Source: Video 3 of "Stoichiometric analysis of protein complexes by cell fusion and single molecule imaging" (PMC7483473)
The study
The authors use a viral fusion protein, VSVG, to fuse cultured cells carrying a fluorescently tagged protein with unlabelled neighbours, as a way to prepare samples for fluorescence correlation spectroscopy and single-molecule imaging. VSVG expression is switched on with doxycycline and the protein is activated by a brief incubation at pH 5.5.

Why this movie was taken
It follows a freely soluble fluorescent protein after the pH drop. Human U2OS cells expressing untargeted, cytoplasmic mNeonGreen (green) were plated with non-fluorescent VSVG-expressing U2OS cells, most likely about ten unlabelled to one labelled (the legend's wording of the ratio is unclear). Only the green channel is shown, so unlabelled cells are not marked. Single-panel confocal time-lapse; faint straight seams suggest a tiled image. The printed clock runs from 2.0 to 106.0 min, presumably counted from the pH drop; 53 frames imply about 2 min per frame. No scale bar is visible.

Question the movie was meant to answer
How does the distribution of green fluorescence across the culture change over time after the pH drop, if at all, and how quickly?

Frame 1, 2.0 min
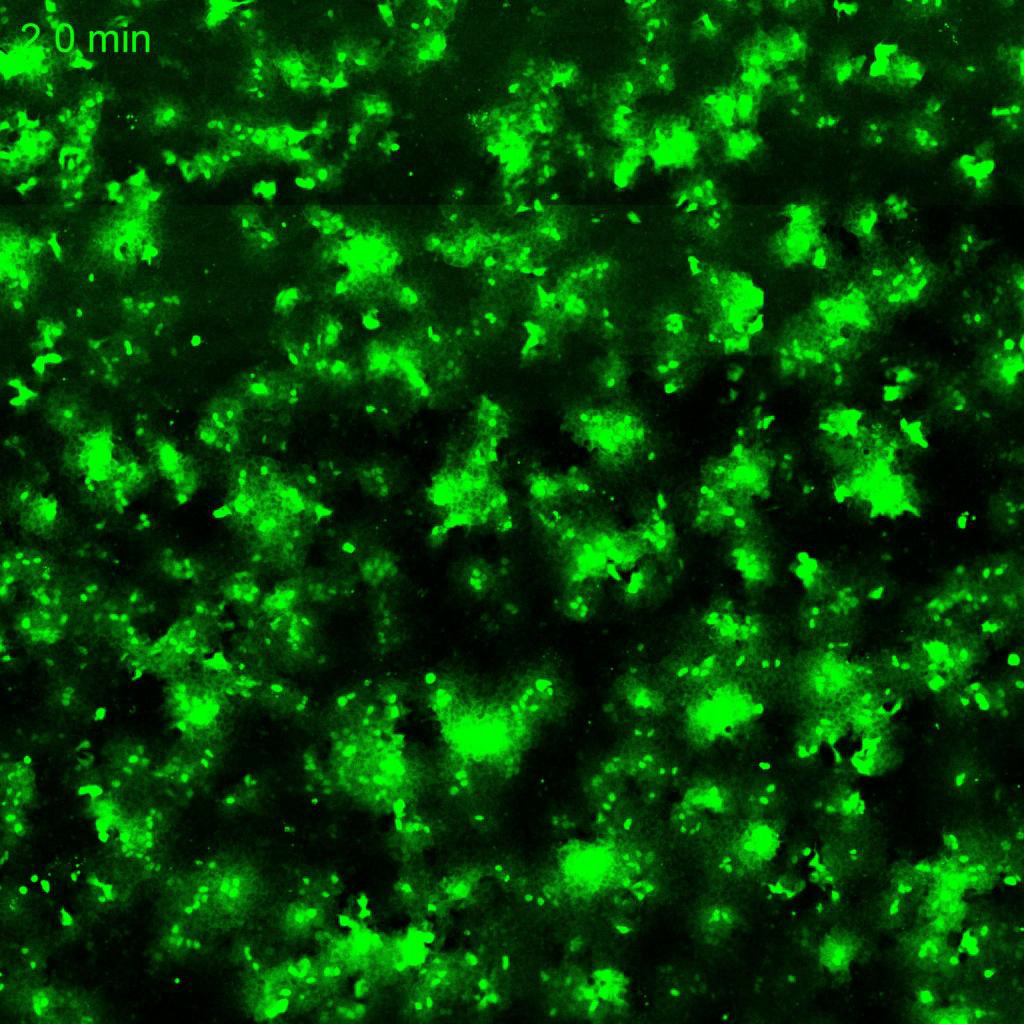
This is a U2OS culture in which a few donor cells fill their cytoplasm with soluble mNeonGreen, surrounded by unlabelled cells carrying VSVG on their surface. At acidic pH, VSVG trimers are known to refold, insert their fusion loops into an apposed membrane and pull the two bilayers together until a pore opens. Because VSVG cells can also fuse with one another, pores could link many cells into one syncytium. mNeonGreen, at about 27 kDa, should diffuse through any pore wide enough, so its spread reports cytoplasmic continuity.

By 2 min, donor cytoplasm is probably already draining into fused neighbours. Saturated donor clusters are surrounded by haloes that fade over several cell widths, and the close-up resolves these as a lacy mesh with dark, roughly nucleus-sized holes. This would fit mNeonGreen entering recipient cytoplasm before it passes through nuclear pores. Conversely, many compact bright ovals within dimmer surroundings are probably donor nuclei still holding protein their cytoplasm has lost, though small rounded donors could look similar. Wide dark areas remain unreached.

No frame precedes the pH drop, so earlier fusion, weakly expressing donors or out-of-focus glow could contribute to the haloes; continued outward spread would favour fusion.

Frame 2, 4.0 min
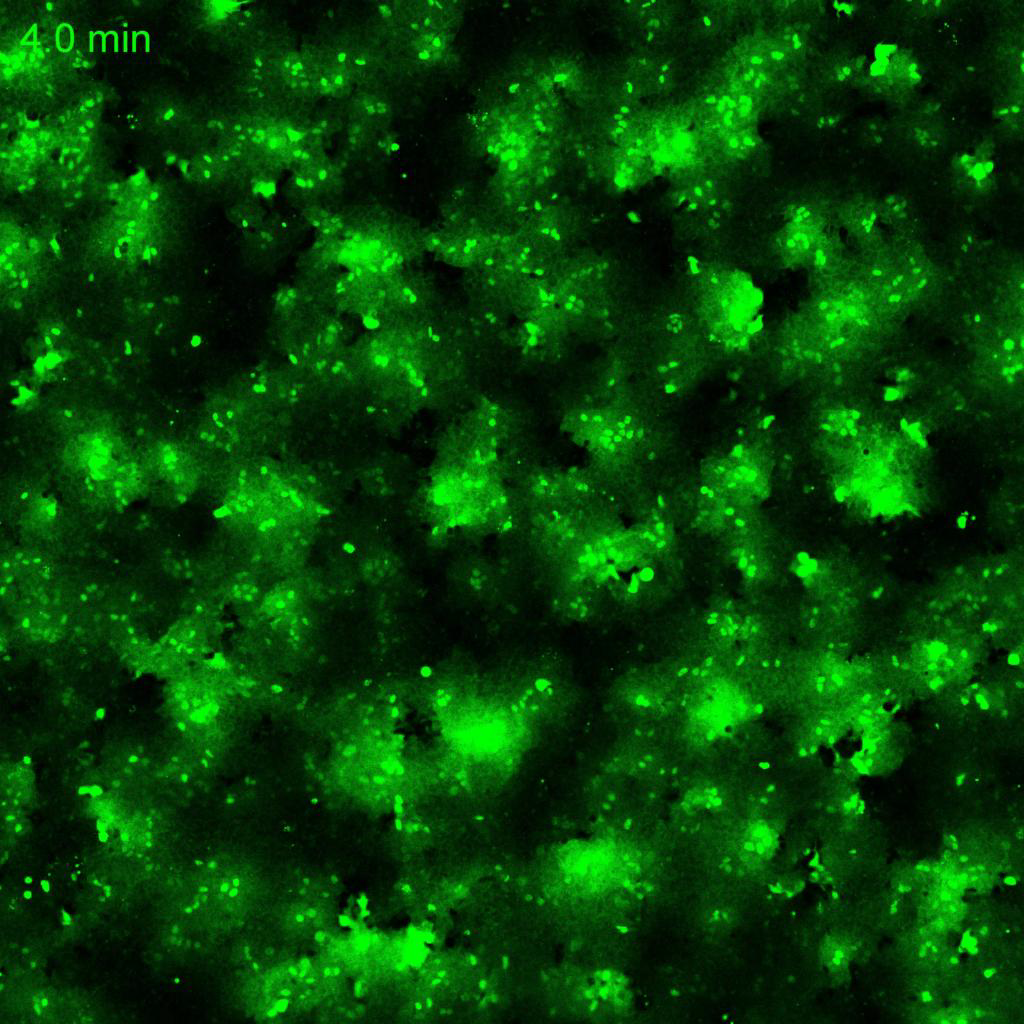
The fused cells now share cytoplasm over a much wider area, and mNeonGreen is running down its concentration gradient from donors into recipients. Many saturated donor clusters have dimmed or shrunk while their haloes broadened and merged, so this is redistribution, and the outward spread strengthens the fusion reading. Free cytoplasmic protein could diffuse roughly 100 µm in two minutes, so the speed suggests wide openings linking several cells in series.

The mesh has softened as its dark holes filled in, probably because mNeonGreen is passively entering recipient nuclei. Compact ovals now stand out where whole donor cells glowed, which supports donor nuclei emptying more slowly than the cytoplasm around them.

Fusion is uneven: some isolated donors stay bright and compact, and sharp-edged dark gaps beside bright areas are probably unfused cells or bare substrate. The faint background also fell in some upper tiles, so darkening there need not mean protein loss.

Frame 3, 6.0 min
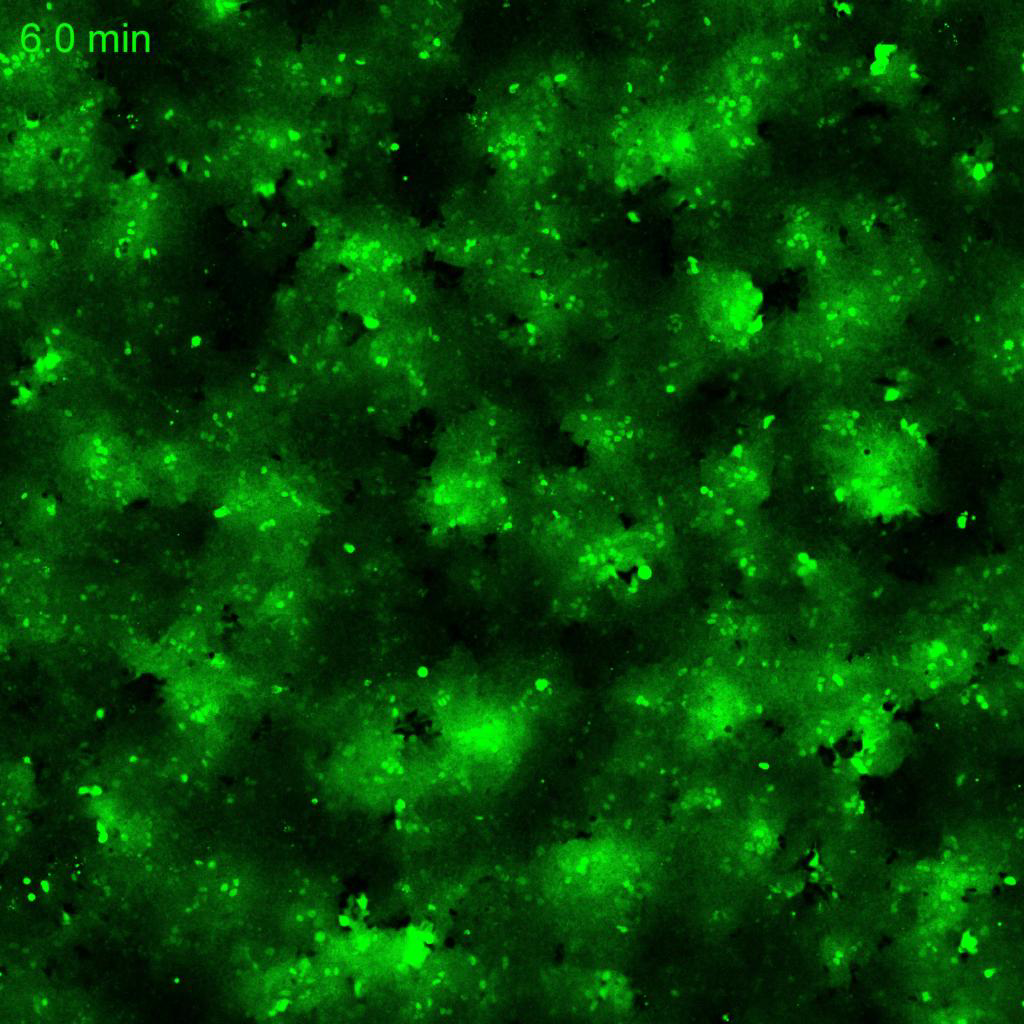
The joined cytoplasm keeps evening out: the brightest donor areas lose about an eighth of their mNeonGreen in two minutes, while the dimmest territory gains about a third, so neighbouring haloes merge into a more continuous network. The fluorescence of the whole field does not fall, so the protein is being redistributed through fused cells and not bleached. The dim territory gains about as much as in the previous two minutes, so the spread has not yet slowed there, even though its fronts look softer as the gradients flatten.

Many of the compact ovals have faded toward the level around them, consistent with donor nuclei slowly releasing their protein through nuclear pores. A few isolated, compact donors remain bright and have probably not fused, or were rounded or dying cells.

Dark gaps now stand out with jagged edges. Next to one saturated cluster, mNeonGreen spreads on the side away from the gap and stops at it, so the gap lacks cytoplasmic continuity. The gaps look sharper mainly because the cytoplasm around them brightens; nothing yet shows the syncytia contracting.

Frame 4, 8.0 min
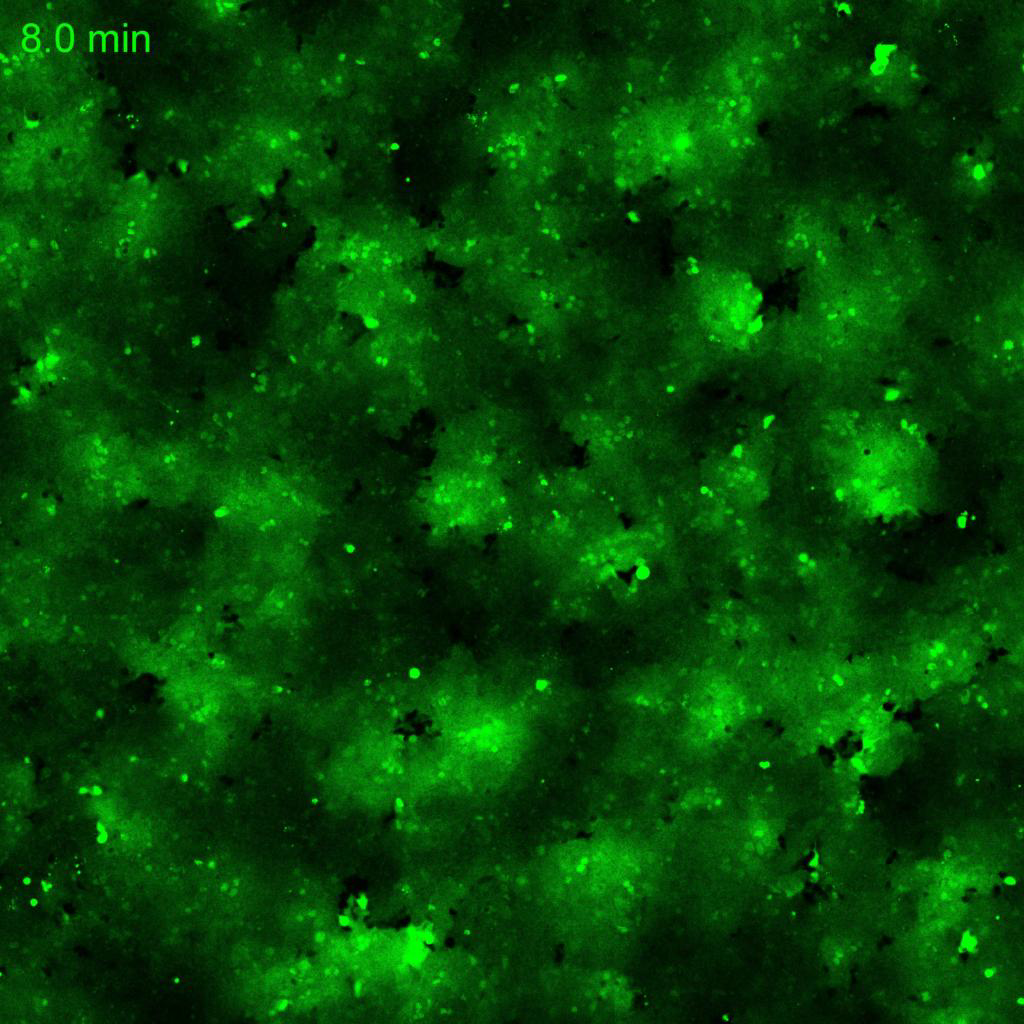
The slower compartment is now catching up: the compact ovals lose about a third of their excess mNeonGreen in two minutes while the cytoplasm around them stays level. Because they fade inside territory that is already filled, the reading of them as donor nuclei draining through nuclear pores gains support, although donors that fused late through small pores could fade the same way.

The wider levelling also continues at a steady pace. Bright donor areas lose about another eighth and the dimmest territory gains about a sixth, most clearly between neighbouring donor areas. By now roughly half of the difference that separated them at 2 min is gone.

A few smooth, round donors keep their brightness, including one beside a three-cornered gap, so they have probably stayed outside the shared cytoplasm. Another has shifted position, as a loosely attached cell would.

Small dark slits within the sheet and the edges of older gaps become clearer. These spaces simply stay dark while the cytoplasm beside them fills, so better contrast explains them and retraction of the fused cells is not needed.

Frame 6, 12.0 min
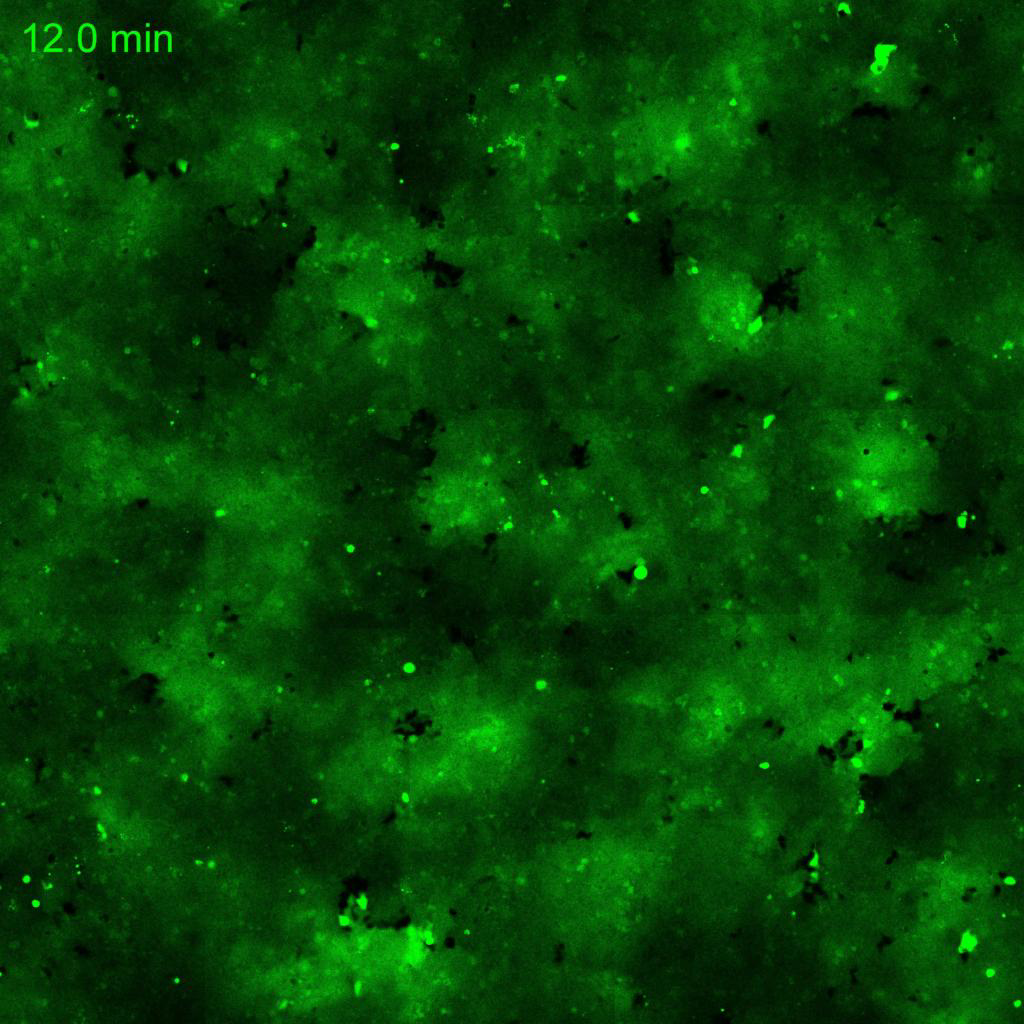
Nuclei and cytoplasm are now coming into equilibrium across the fused areas, leaving slow diffusion between distant cells as the main process. About half of the compact ovals have melted into their surroundings, and the typical oval keeps only about an eighth of the excess it had at 2 min. That pace suits a 27 kDa protein leaking passively through nuclear pores: in COS-7 cells, EGFP re-equilibrates across the nuclear envelope within about 5 min (PMC2843706). The haloes lose height and blur while the valleys between neighbouring donor areas rise. Total fluorescence stays constant, so the haloes dim by sharing protein and not by bleaching.

One donor near the upper right edge loses its bright core steadily over these four minutes. It may have drained through a late or narrow pore, although lysis would look similar.

Fusion remains incomplete. Several smooth, round donors stay saturated, and one halo beside a ragged gap keeps a sharp, curved border against a dark neighbour. Protein is level on each side and steps abruptly between them, which free diffusion would have blurred, so a membrane probably still restricts exchange there. It is not a perfect seal or it is being bypassed, because the step has fallen from about fourfold to under threefold as the dark side fills. Gaps do not grow; small dark holes stand out because the cytoplasm around them is brighter.

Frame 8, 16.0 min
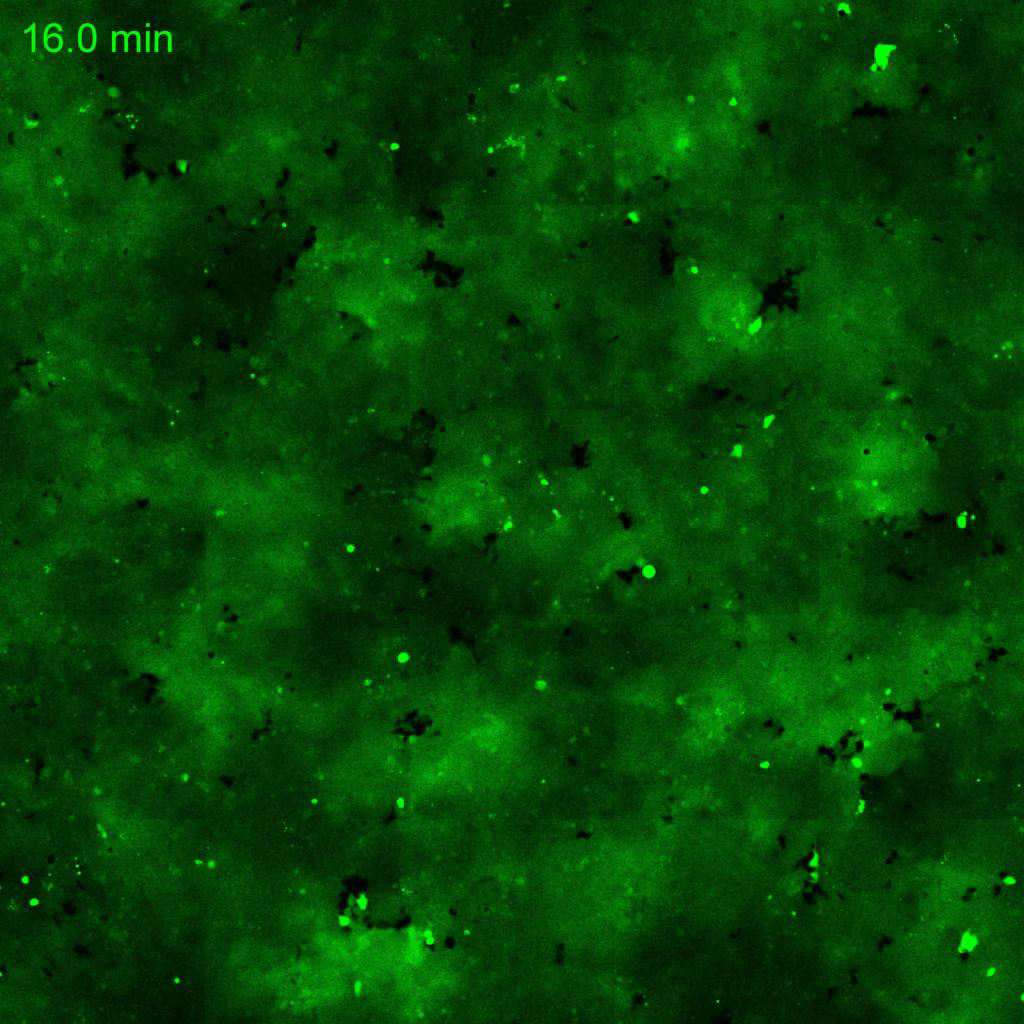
The syncytia are now in the slow phase of mixing, with mNeonGreen evening out over distances of many cells. The haloes keep losing height and their fine speckle fades, while some dim territories between them rise, most clearly the broad dark area beside the upper-left gaps. Its gradual, patchy filling suggests that it is joined to the network by long or narrow cytoplasmic routes. Total fluorescence is nearly unchanged, so bleaching contributes little to the dimming of the haloes.

The donor fading near the upper right edge has now lost most of its excess. A small round donor above the central-lower halo also dims, at a steady pace over the interval, which fits a slow leak through a narrow pore better than sudden lysis; drifting out of focus is also possible.

The round donor beside the three-cornered gap stays saturated and shifts further, as expected of an unfused, loosely attached cell. The sharp halo border is still there, but the step across it shrinks to about twofold as the darker side rises. The two sides therefore do exchange protein, slowly across a restricted boundary or around it. Gaps barely change, so contraction remains unproven.

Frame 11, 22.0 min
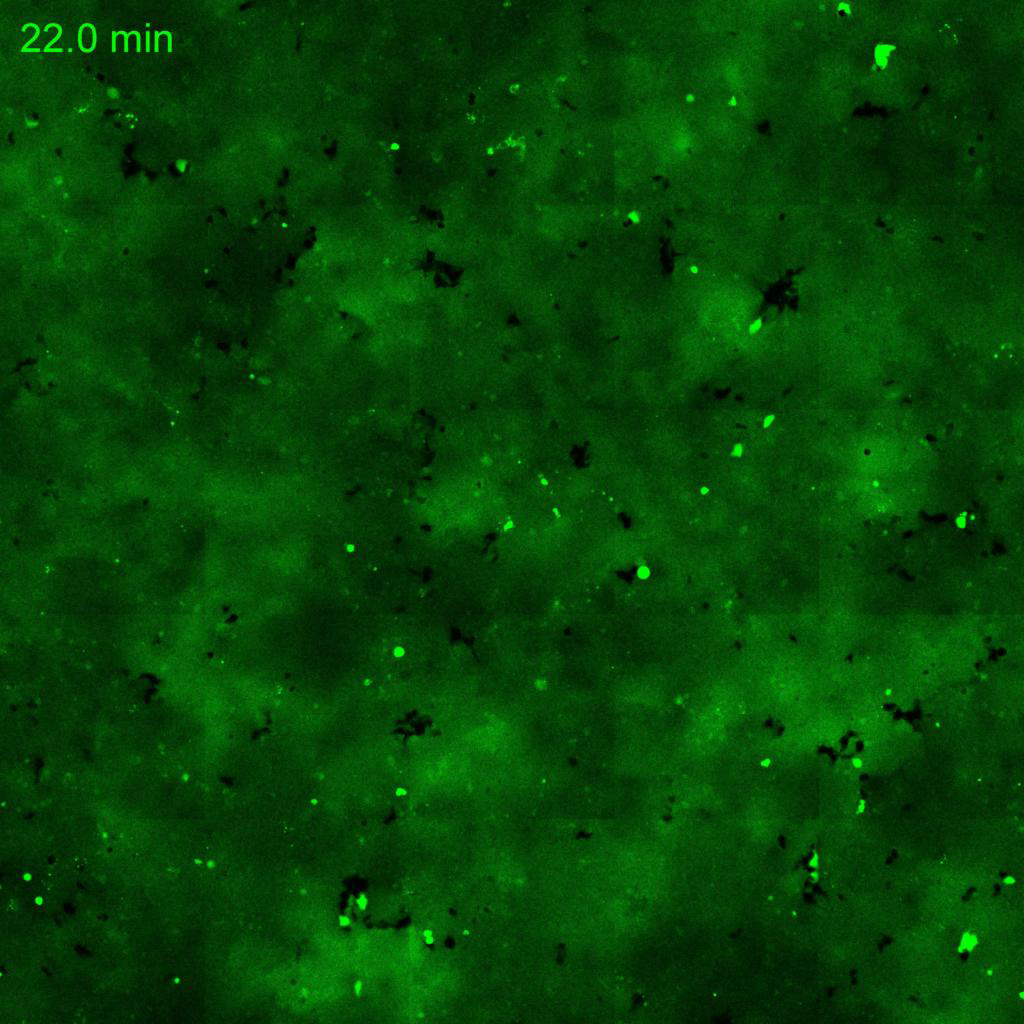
The syncytia are still slowly levelling their shared cytoplasm. Large haloes at the right and centre lose height, and the upper one loses its bright middle, while the dark territory by the upper-left gaps gains mNeonGreen. The field as a whole keeps its fluorescence, so this is transport through joined cells and not bleaching. Another broad dim area left of centre behaves differently: it has kept nearly the same level since 2 min, when bright donors lay beside it, while other dim areas rose past it. It is therefore unlikely to be just too far from donors; poor connection, thin cytoplasm or a local imaging loss are all possible.

A compact oval right of the central-lower gap fades gradually into its surroundings, like a late-draining nucleus or a donor cell with a narrow pore. Several round donors remain saturated, and a few shift slightly or change outline, as expected of unfused, loosely attached cells.

The central gaps now stand out because the cytoplasm around them has brightened, more than because they have grown. This favours the contrast explanation over contraction. Across the sharp halo border the difference has shrunk, but the edge persists, so exchange there remains restricted.

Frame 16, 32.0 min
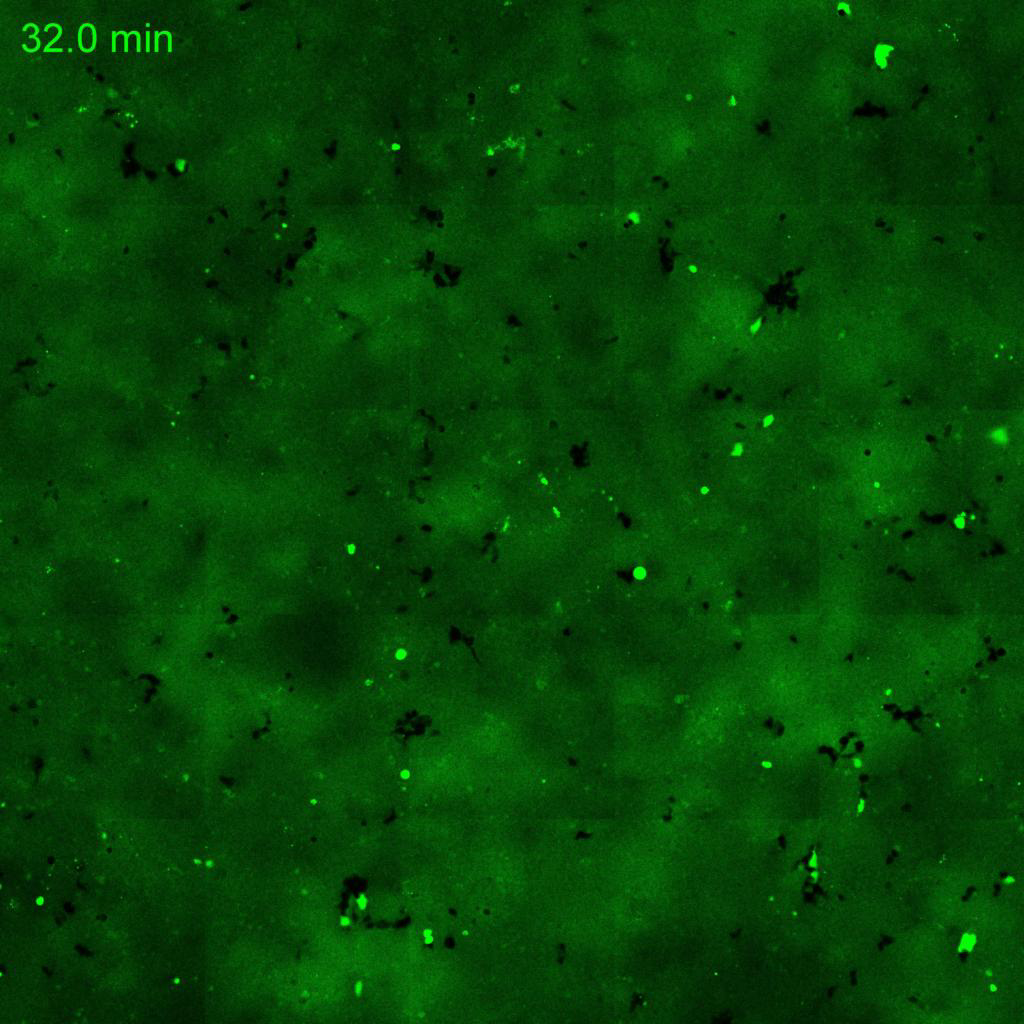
The syncytia are approaching an even cytoplasmic pool, and mixing is now slow. The large haloes at right and lower centre flatten further, while the dark territory by the upper-left gaps rises nearly to its surroundings, so those recipients do share cytoplasm with the network, though by slow routes. About a tenth of the donor-to-recipient difference seen at 2 min remains. The broad dim area left of centre does not rise with the rest; its flat level and smooth outline suggest thin or poorly imaged cytoplasm as much as poor connection. Across the once-sharp halo border the contrast shrinks again, as if cytoplasm were leaking slowly through or around a restricted boundary.

Saturated round cells keep their mNeonGreen, so they remain outside the shared pool. Some are poorly attached: one bright, blurred cell drifts in from the right edge, adding signal without fusion, and one near the lower-left edge disappears, probably by detaching or lysing.

The gaps hold their shape, including one near the centre with a thin slit trailing from it, which has looked much the same since about 12 min. There is no sign of local or sheet-wide contraction.

